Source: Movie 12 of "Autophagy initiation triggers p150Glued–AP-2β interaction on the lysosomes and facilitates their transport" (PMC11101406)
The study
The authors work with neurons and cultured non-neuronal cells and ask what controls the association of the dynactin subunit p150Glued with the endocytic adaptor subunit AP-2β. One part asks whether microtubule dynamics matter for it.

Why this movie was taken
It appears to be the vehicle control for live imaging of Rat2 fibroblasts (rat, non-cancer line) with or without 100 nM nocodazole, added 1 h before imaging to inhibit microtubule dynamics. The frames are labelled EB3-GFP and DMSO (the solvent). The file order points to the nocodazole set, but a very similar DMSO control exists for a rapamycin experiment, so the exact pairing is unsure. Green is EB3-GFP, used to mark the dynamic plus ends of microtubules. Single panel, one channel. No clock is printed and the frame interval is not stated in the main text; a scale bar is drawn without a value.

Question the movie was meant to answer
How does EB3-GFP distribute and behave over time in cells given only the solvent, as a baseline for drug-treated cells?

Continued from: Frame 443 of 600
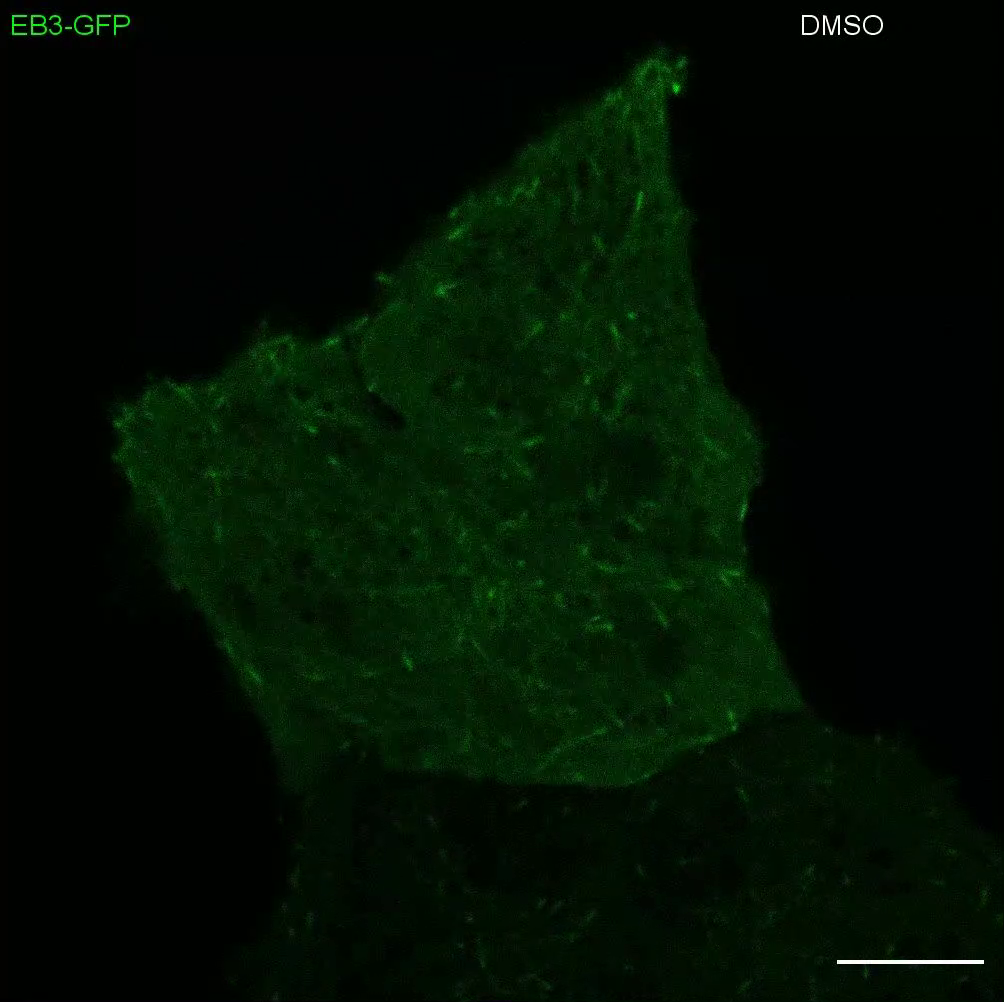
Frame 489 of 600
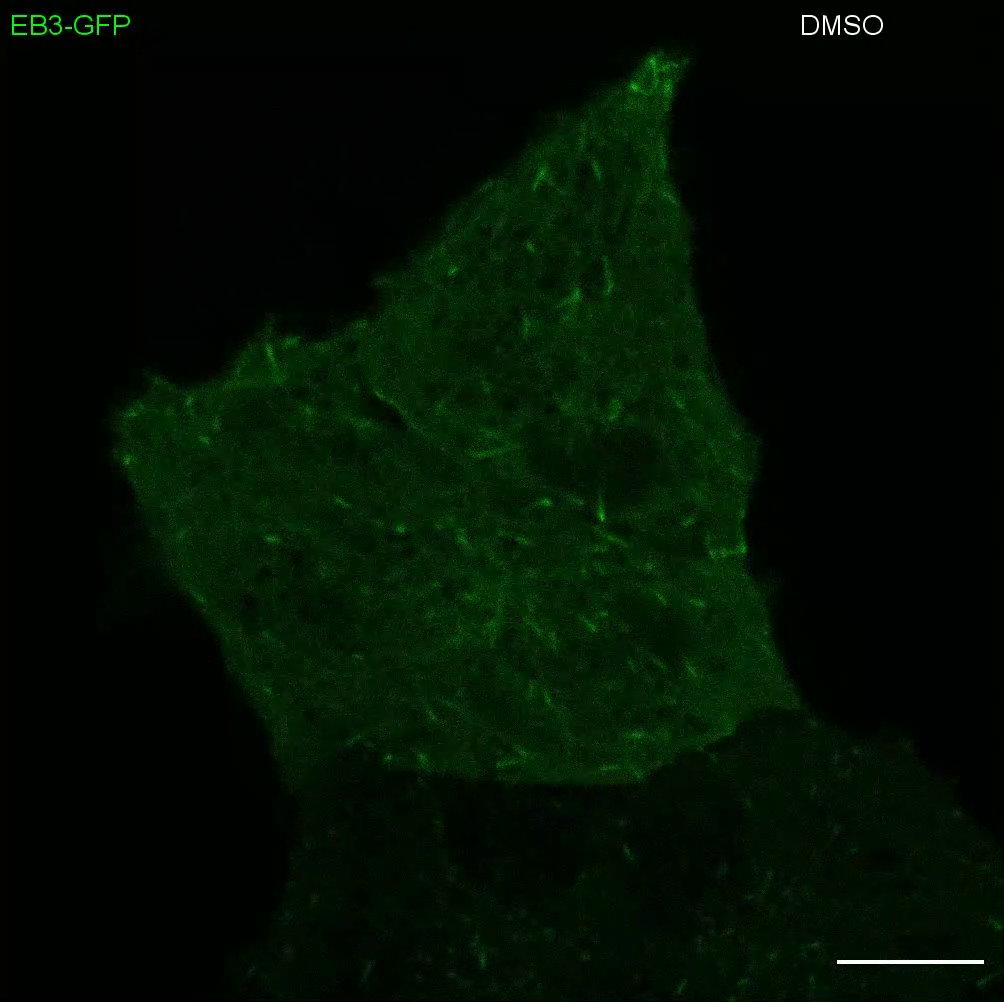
Around the putative organising centre in the brighter cell, EB3 rises again, chiefly because one bright streak grows out toward the neighbour and then stalls with a swollen front. Short comets surround it, and longer streaks later spread toward the neighbour and the concave margin. This supports outward growth from the centre, but one stalled end can look like a burst, so it says little about whether initiation there changes.

Plus ends also follow internal boundaries. EB3 returns to the slit's inner end and lines its edge, so the loss noted before was temporary. Other streaks pass along the border of a larger, rounded EB3-poor region but rarely appear within it. Its two-lobed area has steadily darkened while nearby cytoplasm has not. It is probably the underside of the nucleus coming into focus, since EB3-GFP is also excluded from nuclei in other cells of this study.

At the protrusion's base, a row of parallel dashes appears briefly and disperses, probably another short-lived shared path. EB3 thins along the long margin while gathering at the protrusion tip and the border with the neighbour. At the concave margin, streaks reaching the edge meet EB3 running along it, so the arrest seen there was not the site's only outcome.

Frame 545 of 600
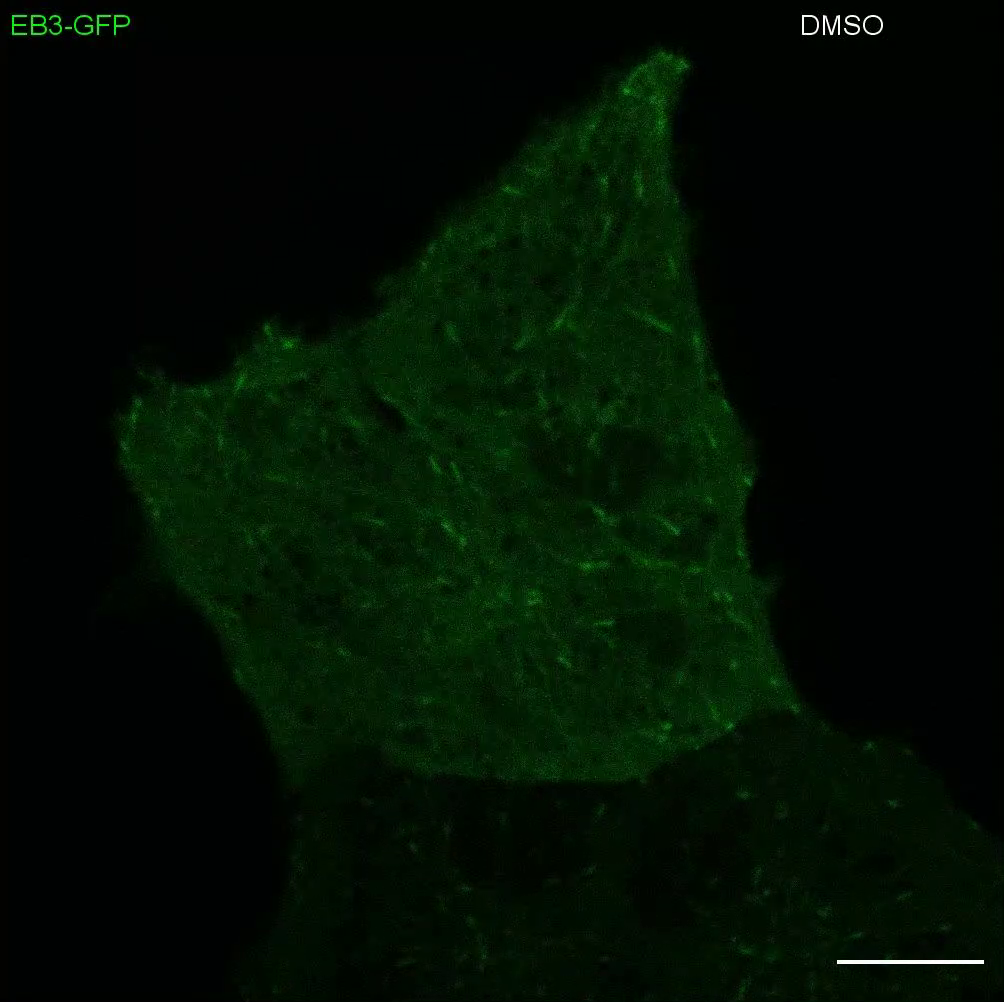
Plus ends keep arriving at the concave margin, where growth now redirects rather than stopping. The short EB3 streak meeting the edge gives way to an edge-parallel one that lengthens and brightens, then fades, probably as growth along the cortex slows and the lattice matures. Separate ends replacing one another there could look similar.

Behind it, comets approaching from the cell centre line up into a long, nearly continuous file pointing at that margin, suggesting several ends following a shared path. Toward the slit, by contrast, a pair of parallel comets creeps forward only slightly.

Ends also reach the large rounded EB3-poor region. A streak at its protrusion-facing border draws out and is followed by faint dashes over the region. If this is the nucleus, those microtubules run beneath or over it, so it diverts some ends without blocking all of them.

The putative organising centre becomes quieter, with EB3 near it at about half its level in the last rise. A few comets still leave toward the neighbour, and one compact spot brightens beside it without travelling, perhaps an end growing through the focal plane. EB3 thins along the neighbour border, but growth persists in both cells.

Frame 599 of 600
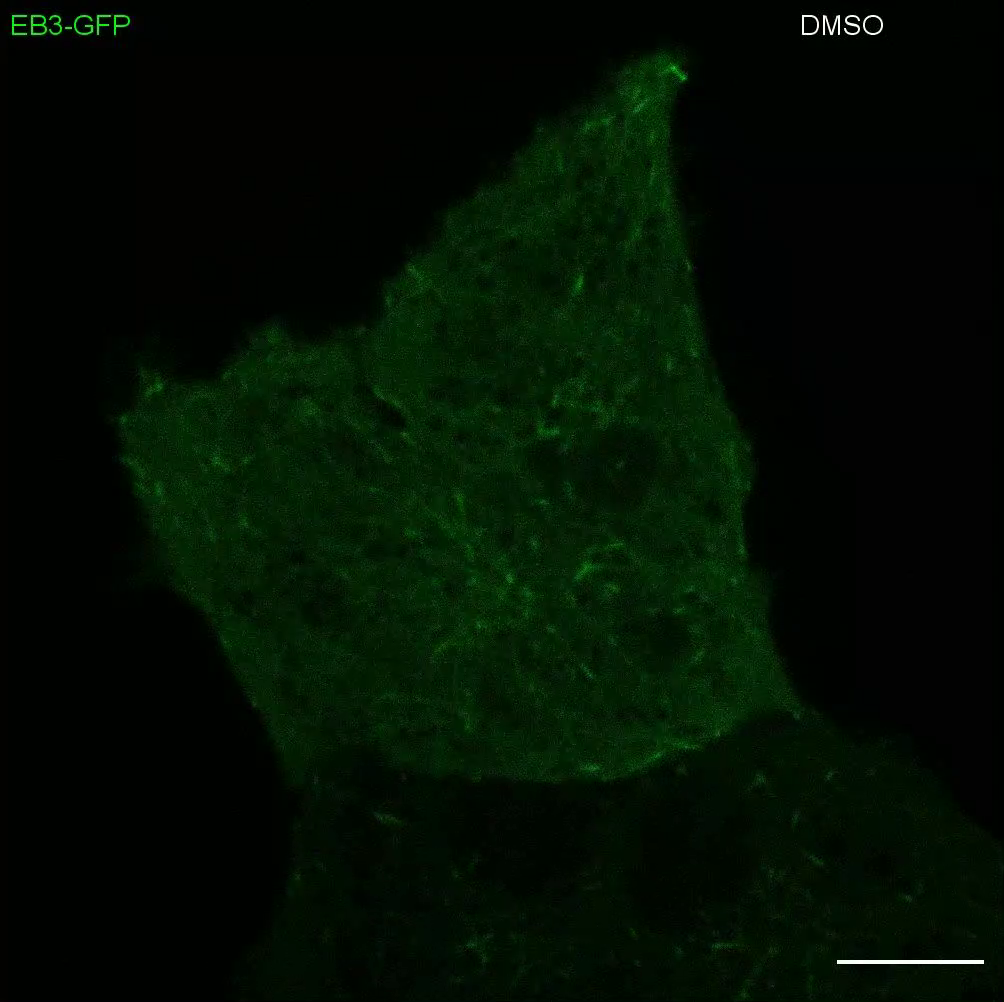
Plus ends now gather and bend at the protrusion-facing border of the large rounded EB3-poor region. Short EB3 streaks brighten there at many angles, some hooked, then loosen. Ends deflected by the probable nucleus would explain this; local nucleation, perhaps at the Golgi, is also possible. A faint dash still crosses the region, so it is not a strict barrier.

Nearer the protrusion, one streak creeps tipward while shortening, and another fades after reaching the free side. On the long margin, an arriving comet forms a brief V with a second streak, then weakens. A few faint comets loosely ring the putative organising centre, the file toward the concave margin disperses, and edge-parallel EB3 returns along part of the neighbour border.

By the end, comets still fill both cells, whose outlines have barely changed, and they are as numerous as at the start. They stand out about a third less, however, and EB3 along the long free side and the protrusion's long margin has fallen to about a fifth. Diffuse EB3-GFP has not dimmed, so bleaching does not explain this. A focal plane shifting off the basal cortex is likelier, though real cortical loss is possible. The baseline is therefore sustained comet growth, with the margins a poor measure.

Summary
Rat2 fibroblasts keep their microtubule network in constant turnover. Growing plus ends carry EB3-GFP comets; from other work, EBs prefer the nucleotide state of new lattice (PMC2761489). No clock is printed, so times are frame numbers. By frame 11 comets advance stepwise, confirming growth. Around a central site, probably the centrosome, about nine in ten tracked comets move outward. At the protrusion's base, ends grow both ways, and inward tracks outnumber outward ones by nearly two to one. Where ends meet the cortex, some appear to turn and grow along it (frames 205, 287–319, 545), while another stops and loses EB3 (frame 443). Comets are as numerous at frame 599 as at frame 1, but their contrast falls by about a third, and EB3 along the long free side and the protrusion's long margin drops to about a fifth. Diffuse EB3-GFP does not fall, and a probable nucleus darkens into view. A focal plane drifting off the basal cortex explains this better than bleaching, though real cortical loss cannot be excluded.

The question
In solvent alone, EB3-GFP marks many discrete comets throughout the interior, along the margins and at the protrusion tip, with diffuse cytosolic signal and sometimes faint lattice labelling. Comets appear, advance, slow, turn and fade, and are replaced through the whole recording. The movie answers the question clearly for distribution and qualitative behaviour: frame 1 shows the pattern, frames 11–125 the movement, and frames 233, 397 and 599 its persistence. It answers only partly as a quantitative baseline, because the frame interval and scale value are missing, only two cells are seen, and edge signal and contrast drift. The next supplementary file shows EB3-GFP with nocodazole, where comets are few, short and faint; the rapamycin movie has a separate DMSO control beside it. The nocodazole pairing is therefore likely, though not stated. This movie alone cannot show nocodazole's effect or p150Glued–AP-2β association.

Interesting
Plus ends grow inward from the protrusion, sometimes side by side (frame 397). This could reflect non-centrosomal nucleation or microtubules looping back. I am fairly sure of the inward movement, but not its source. Tracking comets with centrosome and Golgi markers, or after centrosome ablation, would test this.

Ends reaching the cortex have mixed fates. In control myoblasts most stop there and dwell, whereas after EB3 depletion most keep growing (PMC1971230), so added EB3-GFP might itself affect the outcome here. I am moderately sure of the turns and unsure of the cause. Comparing EB3-GFP levels, or labelling tubulin instead, would test this.

Ends line an EB3-poor band and slit (frames 233–287). Actin bundles, membrane folds or adhesions could guide them. I am moderately sure of the alignment. Imaging EB3 with actin, membrane and paxillin markers, then mildly disrupting actin, would distinguish these. EB3 at the centre also rises and falls, but no more than elsewhere, so bursts of nucleation are not shown.

